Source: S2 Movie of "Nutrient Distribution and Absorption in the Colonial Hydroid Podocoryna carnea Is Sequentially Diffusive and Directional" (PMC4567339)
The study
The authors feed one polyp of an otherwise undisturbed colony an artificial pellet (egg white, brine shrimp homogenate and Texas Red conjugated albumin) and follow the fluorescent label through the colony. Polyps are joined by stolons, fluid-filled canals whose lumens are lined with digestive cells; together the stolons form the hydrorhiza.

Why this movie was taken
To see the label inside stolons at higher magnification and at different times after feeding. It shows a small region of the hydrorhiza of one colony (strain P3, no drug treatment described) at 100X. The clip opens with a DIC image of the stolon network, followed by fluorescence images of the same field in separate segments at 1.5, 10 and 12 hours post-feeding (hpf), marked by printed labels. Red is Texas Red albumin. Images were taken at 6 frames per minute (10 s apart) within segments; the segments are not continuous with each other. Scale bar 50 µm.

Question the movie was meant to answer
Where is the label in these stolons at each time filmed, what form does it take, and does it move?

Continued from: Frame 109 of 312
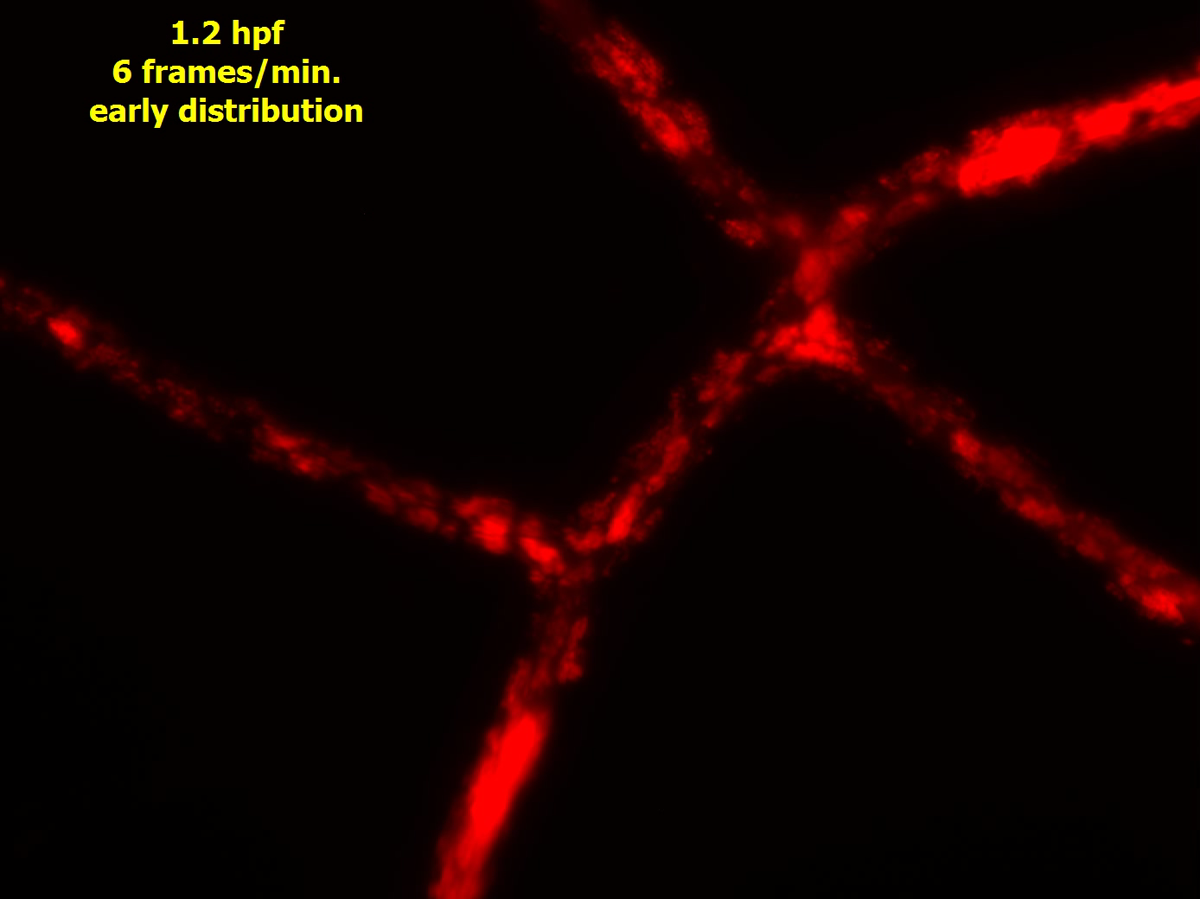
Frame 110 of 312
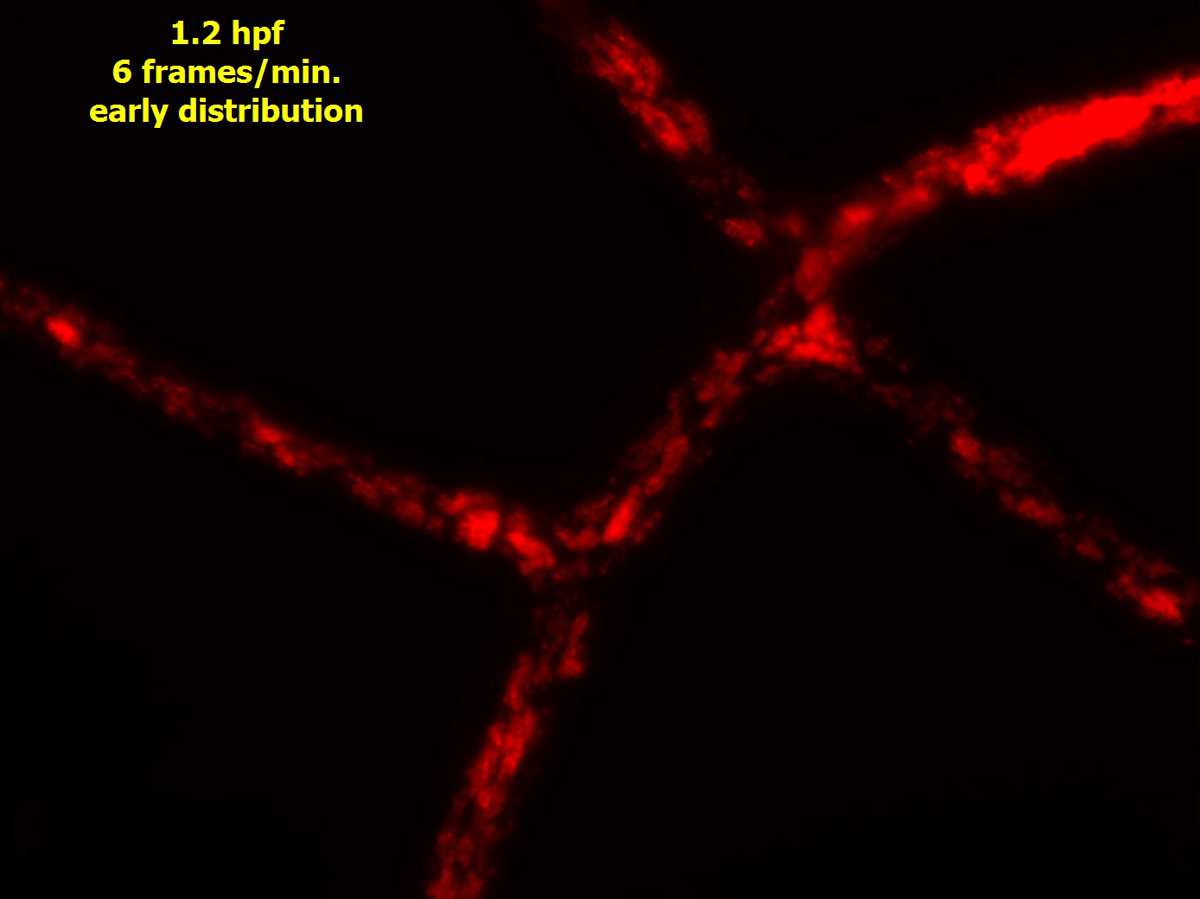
The lumens are clearing together, probably as gut fluid drains toward stolons or polyps beyond the field. Within 10 s the lower stolon loses its dense Texas Red mass, exposing rows of separate clumps. The softer glow in the lower right and upper left stolons also goes, while their clumps stay in place and look sharper. That supports dilute label in the lumen fluid, with a separate share held in or on the lining. Neither the left nor the connecting stolon fills, so the lower slug probably left again by its far end, though a quick passage would be missed.

The upper right mass moves farther from the junction and now forms one longer, bright stretch, leaving clumps where its inner end lay. It may have joined the material beyond it, or received more from outside the field.

In the left stolon, clumps shift together away from the lower junction, more near it than farther out. The lining there has probably shortened or flexed slightly, since its clumps keep their order.

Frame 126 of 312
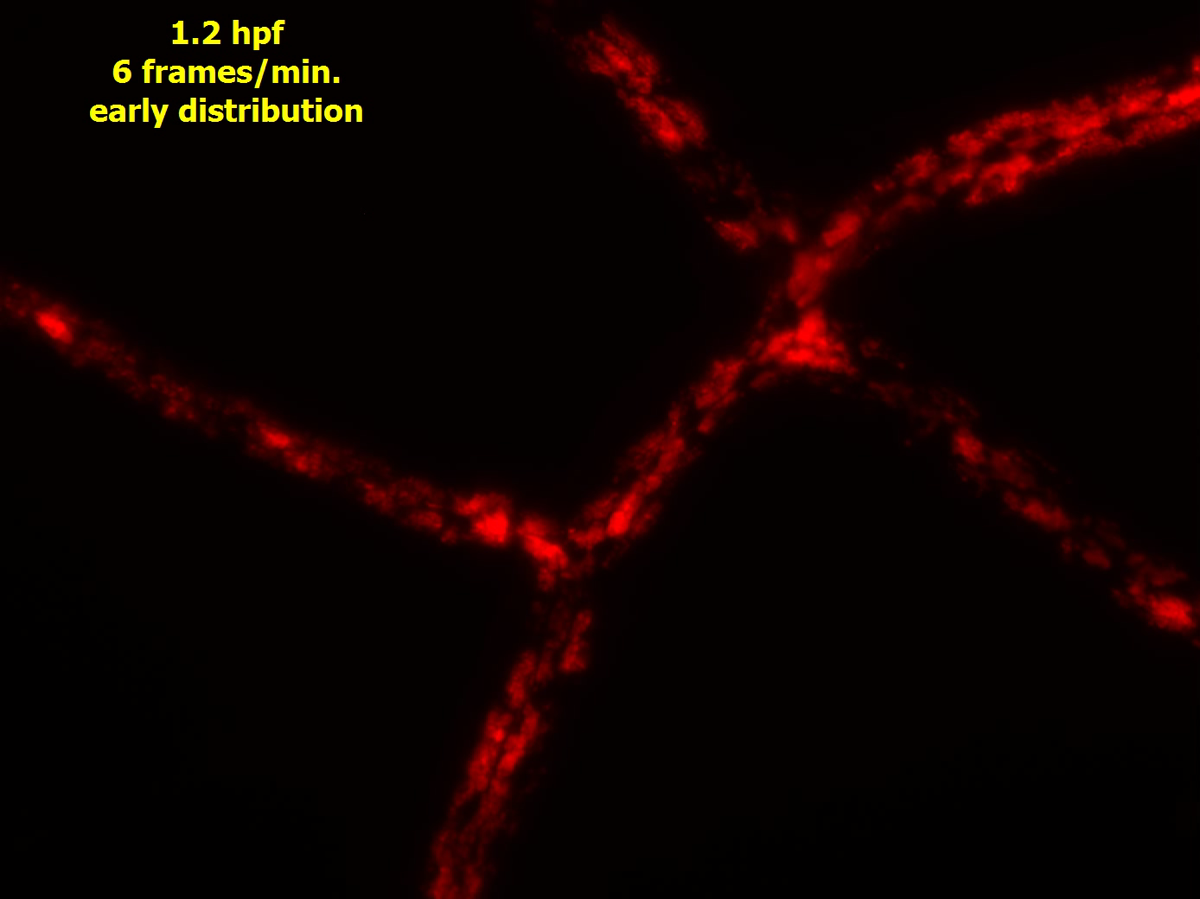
The field has settled into a quieter phase: dense food-rich loads have left the visible lumens, and what remains is mostly label held in or on the lining. The dense Texas Red mass in the upper right stolon is gone within 30 s, and no dense slug shows in any stolon for the next two minutes or so. It probably left by its outer end, since the other branches never fill, though a quick passage could be missed. One soft glow of dilute label still passes through the upper left and lower right canals, about 95 s after the previous one, so pumping has not stopped.

Clearing exposes two irregular rows of clumps with dark gaps between them. The walls of the upper right, upper left and lower stolons are now brighter than in the quiet period before these slugs arrived, while the lower right wall is not. The lining has therefore probably gained label where loads lingered or passed often, although adhering particles, or residual fluid in the upper left, could contribute.

In the left stolon, the clumps near the lower junction slide about 6 µm back toward it in the same 30 s, so the earlier flexing was reversible, probably caused by changing fluid pressure or contraction of the tissue.

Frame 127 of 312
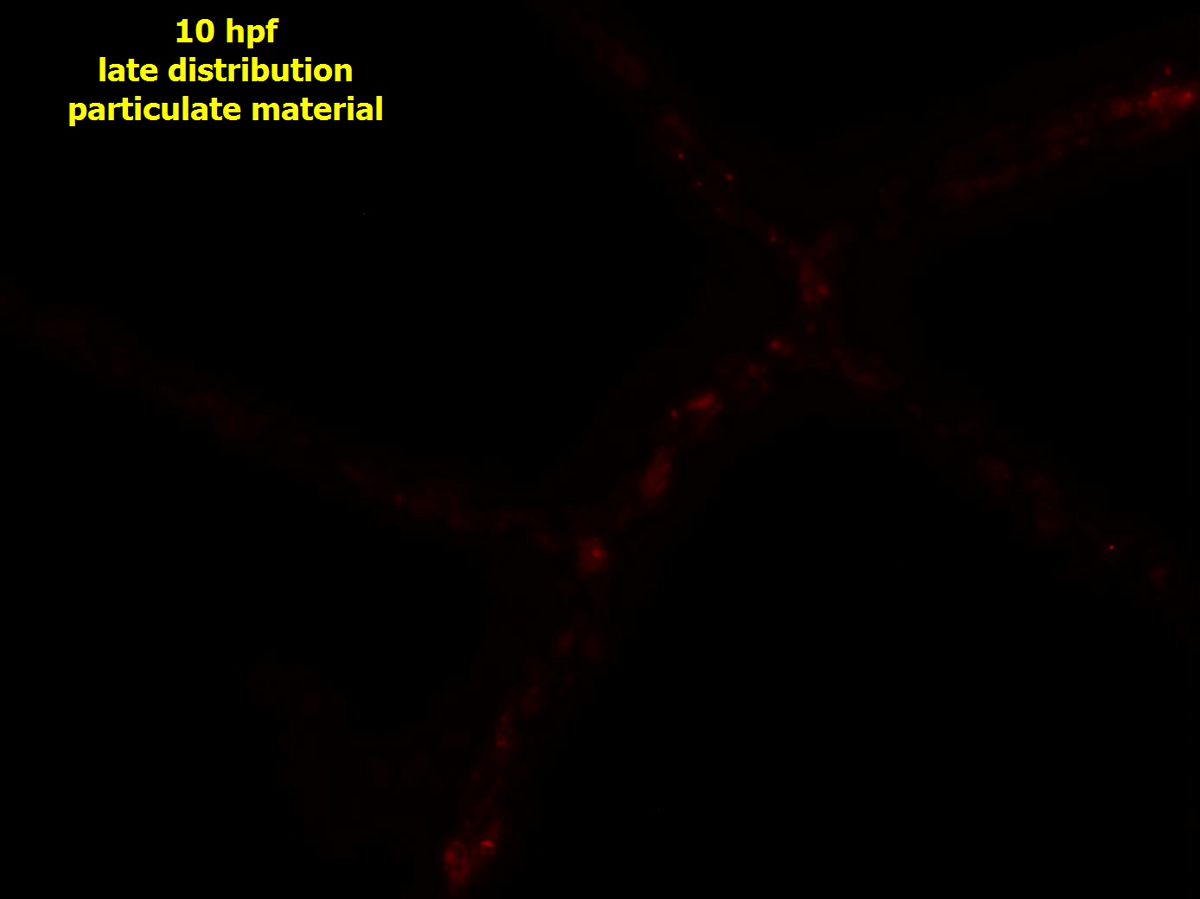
Nearly nine hours have passed since the last segment (the label now reads 10 hpf), and the lining has lost or redistributed much of its early load of food protein, but very unevenly. The broad Texas Red clumps of the upper left and left stolons are reduced to faint patches and pinpoint grains. The lower junction and a patch in the connecting stolon keep much more, and the far end of the lower stolon is about as bright as it was early on.

Exposure may differ and earlier imaging may have bleached the dye, so overall dimness does not measure loss. A uniform change of that kind would not dim one stolon several-fold and leave the end of another unchanged. Digestive cells in different places have probably captured different amounts, or broken down albumin and released labelled fragments at different rates, while surface-stuck label may have washed away.

The compact spots in the connecting, lower and outer upper right stolons could be label concentrated in vesicles, undigested residue, or particles in the lumen. Their movement over the next frames should help separate these.

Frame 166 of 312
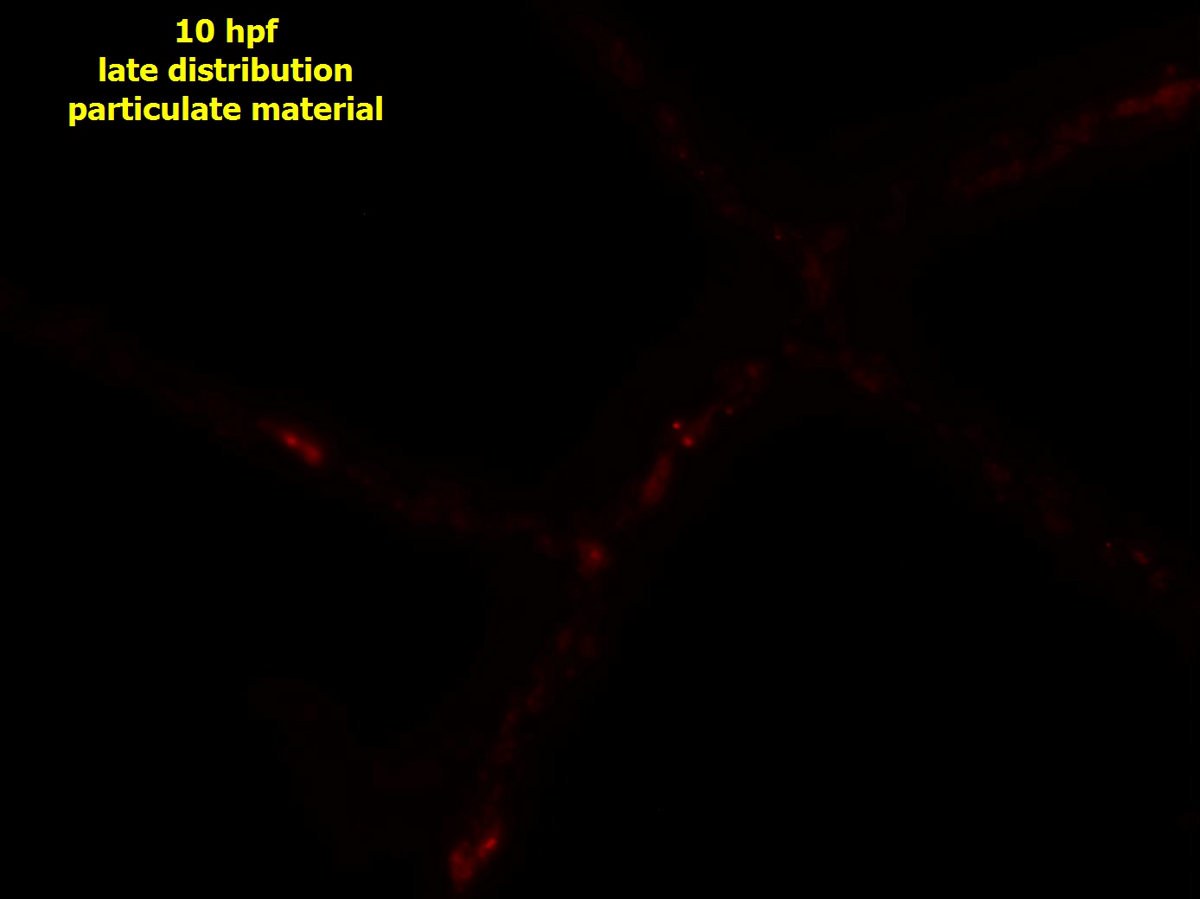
The shared gut still circulates food residue ten hours after feeding, now mostly as separate particles, with occasional streams. Over about 6.5 minutes (at 10 s per frame), a bright Texas Red streak fills the upper junction and lower right stolon in one capture, and about 160 s later another runs from the upper right round into the lower right stolon. Each is largely gone 10 to 20 s later. These canals are therefore open and can be joined as one flow path without involving the connecting stolon.

Between streams, particles stall. One cluster crosses from the connecting stolon into the start of the lower stolon within 10 s and rests there for about a minute. Single bright spots settle near the same place in the inner upper right stolon three times, the last for nearly two minutes, then leave. That spot may be a pocket of slack flow or a sticky stretch of lining. The particles are probably undigested food or residue shed by digestive cells.

A second share stays put: dim patches in the connecting stolon and at the lower junction keep their places, as expected of label held by the lining. An elongated mass has now entered the left stolon, where no dense load appeared earlier in this segment, so that canal is probably open to flow too.

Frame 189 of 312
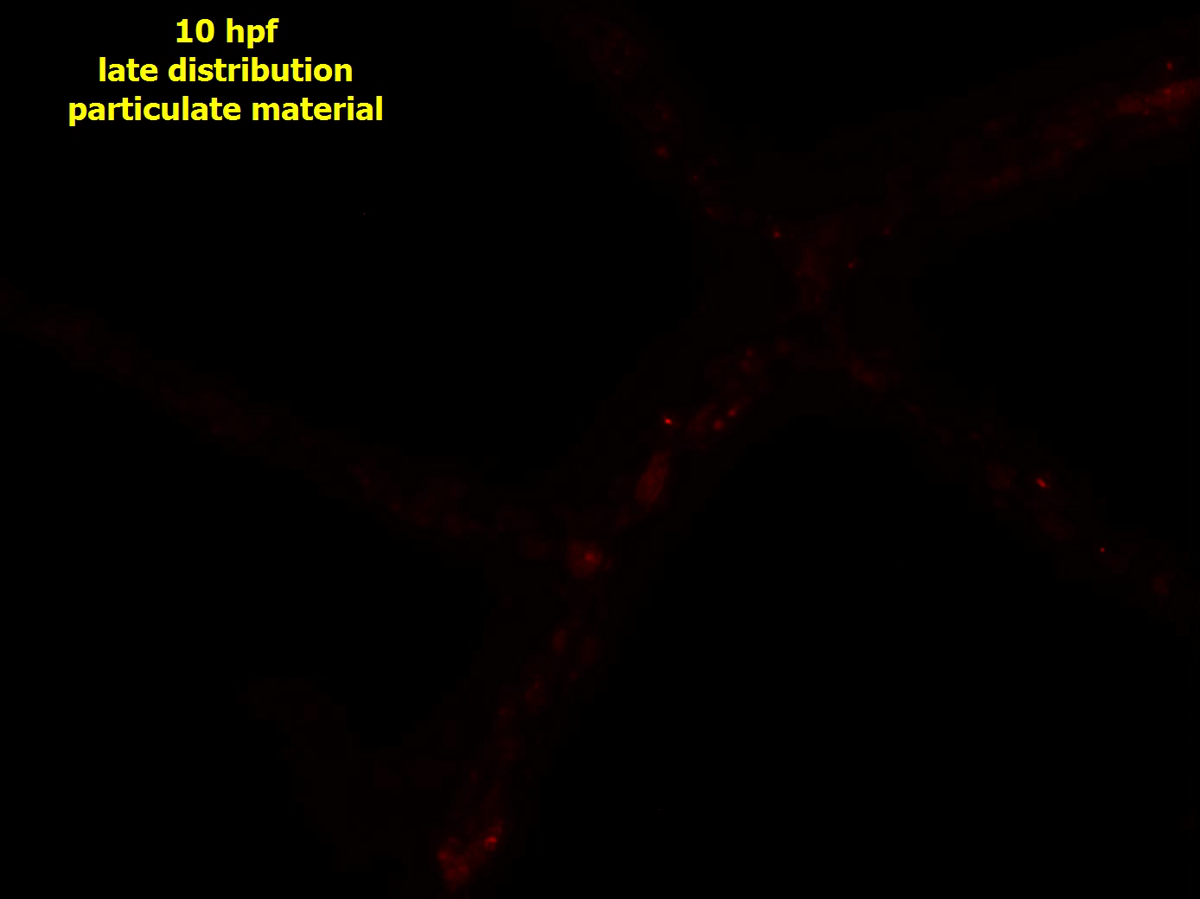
The gut fluid is still moving undigested residue in bursts, and single particles stall where canals meet. Over nearly four minutes (at 10 s per frame), the elongated Texas Red mass in the left stolon separates into two spots, one slightly farther from the lower junction, holds there for about a minute, then smears and vanishes, so it was probably a loose aggregate in the lumen. Clusters gather at the upper junction at first and, about two minutes later, in the upper and lower right stolons. Amid that second burst a dense streak fills the whole lower stolon up to the lower junction in a single capture and is gone 10 s later, the strongest flow of this interval.

One bright spot sits at the mouth of the connecting stolon for about 3.5 minutes and is then lost. It jostles slightly at first and jumps about 7 µm as the second burst arrives, so it was probably held in slack flow or stuck loosely to the lining, although one particle may have replaced another. A smooth glow in several canals between bursts suggests dilute label as well, though stray light in one frame exaggerates it.

The elongated patch and a pinpoint grain in the connecting stolon persist throughout, consistent with label retained in or on digestive cells. The field ends with few bright particles.

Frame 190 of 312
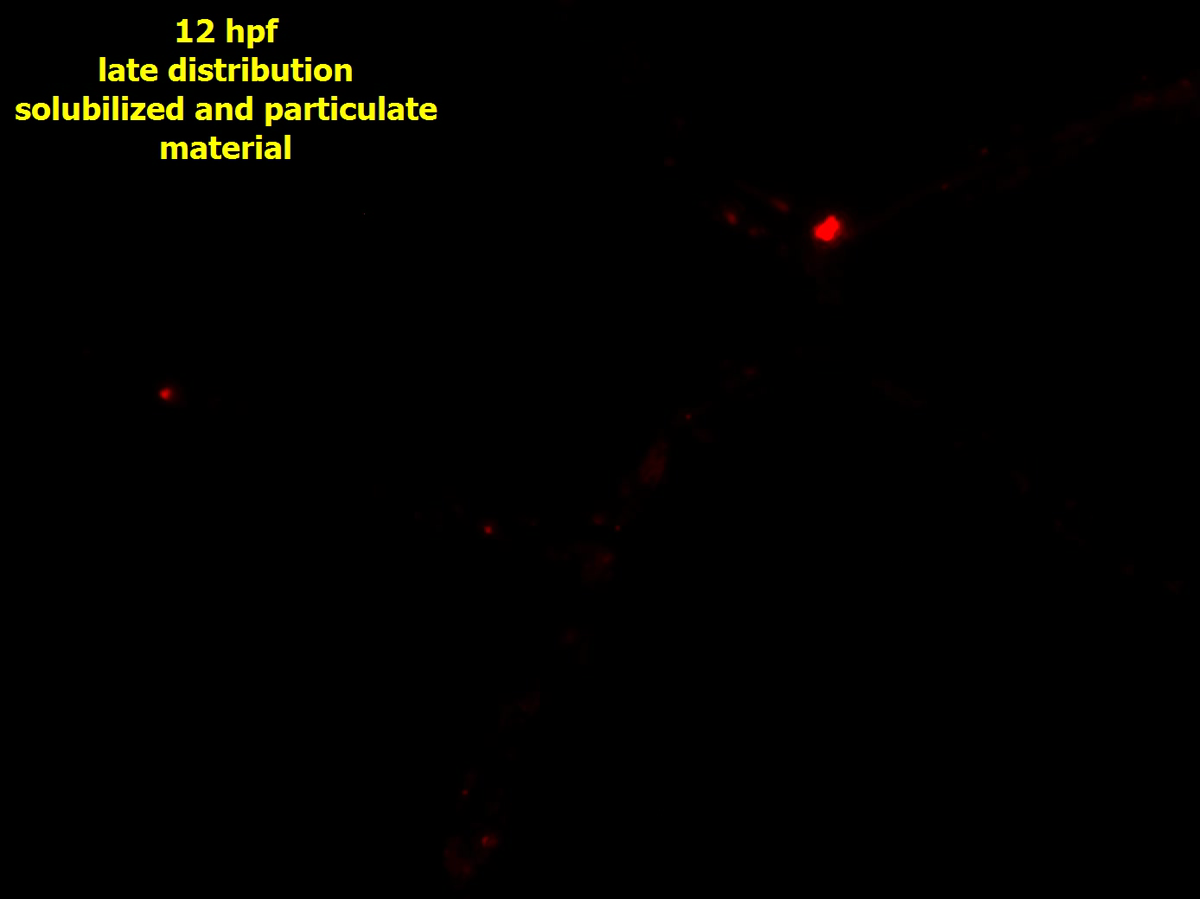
By 12 hours after feeding (about two hours later by the printed labels), the digestive cells probably still hold a small share of the food protein while the gut fluid carries coarse residue. The elongated Texas Red patch in the connecting stolon has kept its place and shape across the gap, and dim patches remain at the lower junction, in the outer upper right stolon and far down the lower stolon. Lumen particles would hardly stay put for so long in canals with such flow, so the case for cell-held label is stronger, although firmly stuck material is not excluded.

Other wall label looks much weaker, and some has probably been digested and released. How much cannot be judged here, because this segment is shown with a darker baseline that hides the faintest signal. A dense, compact mass about 9 µm across now sits in the upper junction, and two isolated spots lie along the left stolon. These are probably undigested aggregates or residue shed by digestive cells.

The printed label also names solubilized material, but no canal is filled by a smooth glow yet; only a faint thread leads from the mass into the upper right stolon. Dissolved label should appear as an even glow that comes and goes with flow.

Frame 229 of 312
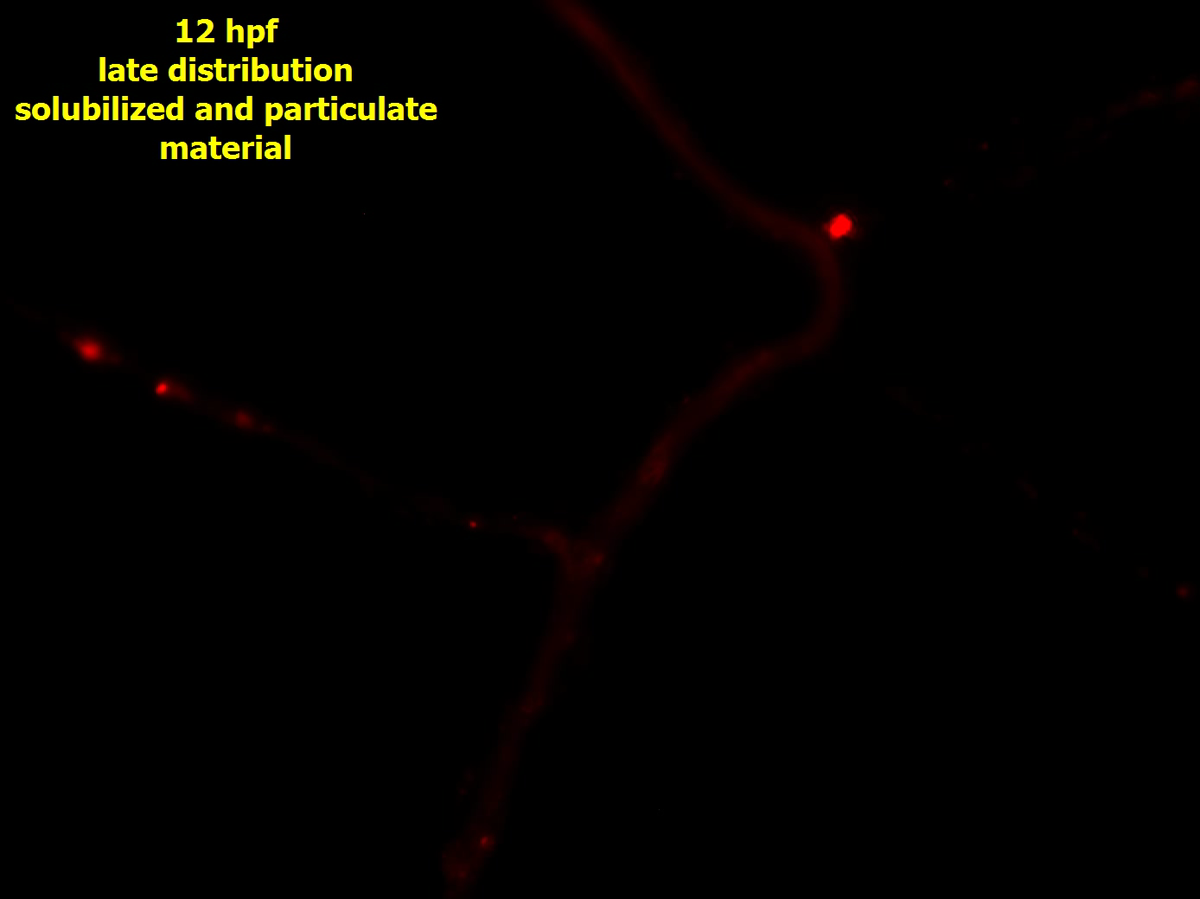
The gut fluid now carries a form of food label that behaves as if dissolved. A smooth Texas Red glow fills the connecting and lower stolons, clears within 10 to 20 s, and returns in several further pulses that also take in the upper left and, at times, the left stolon. The last pulse is the strongest and has dropped by more than half within 10 s. Label moving that fast must be in the fluid; it may be albumin fragments freed by digestion in polyps or lining cells, though very fine particles would look alike. Before the second large fill a streak travels down the upper left stolon, so that pulse probably entered there.

Coarse residue travels too. A dense rounded mass appears in the lower stolon and is gone within 30 s, and another fills the outer upper right stolon in a single capture. That canal is therefore open, while the glow mostly passes it by. A small particle rests at the mouth of the lower right stolon for more than a minute, but no glow enters there; closure or local pressure could exclude it.

The upper junction mass barely shifts as all this passes, so it is probably lodged or sheltered. The elongated patch reappears between fills, again consistent with label held by the lining.

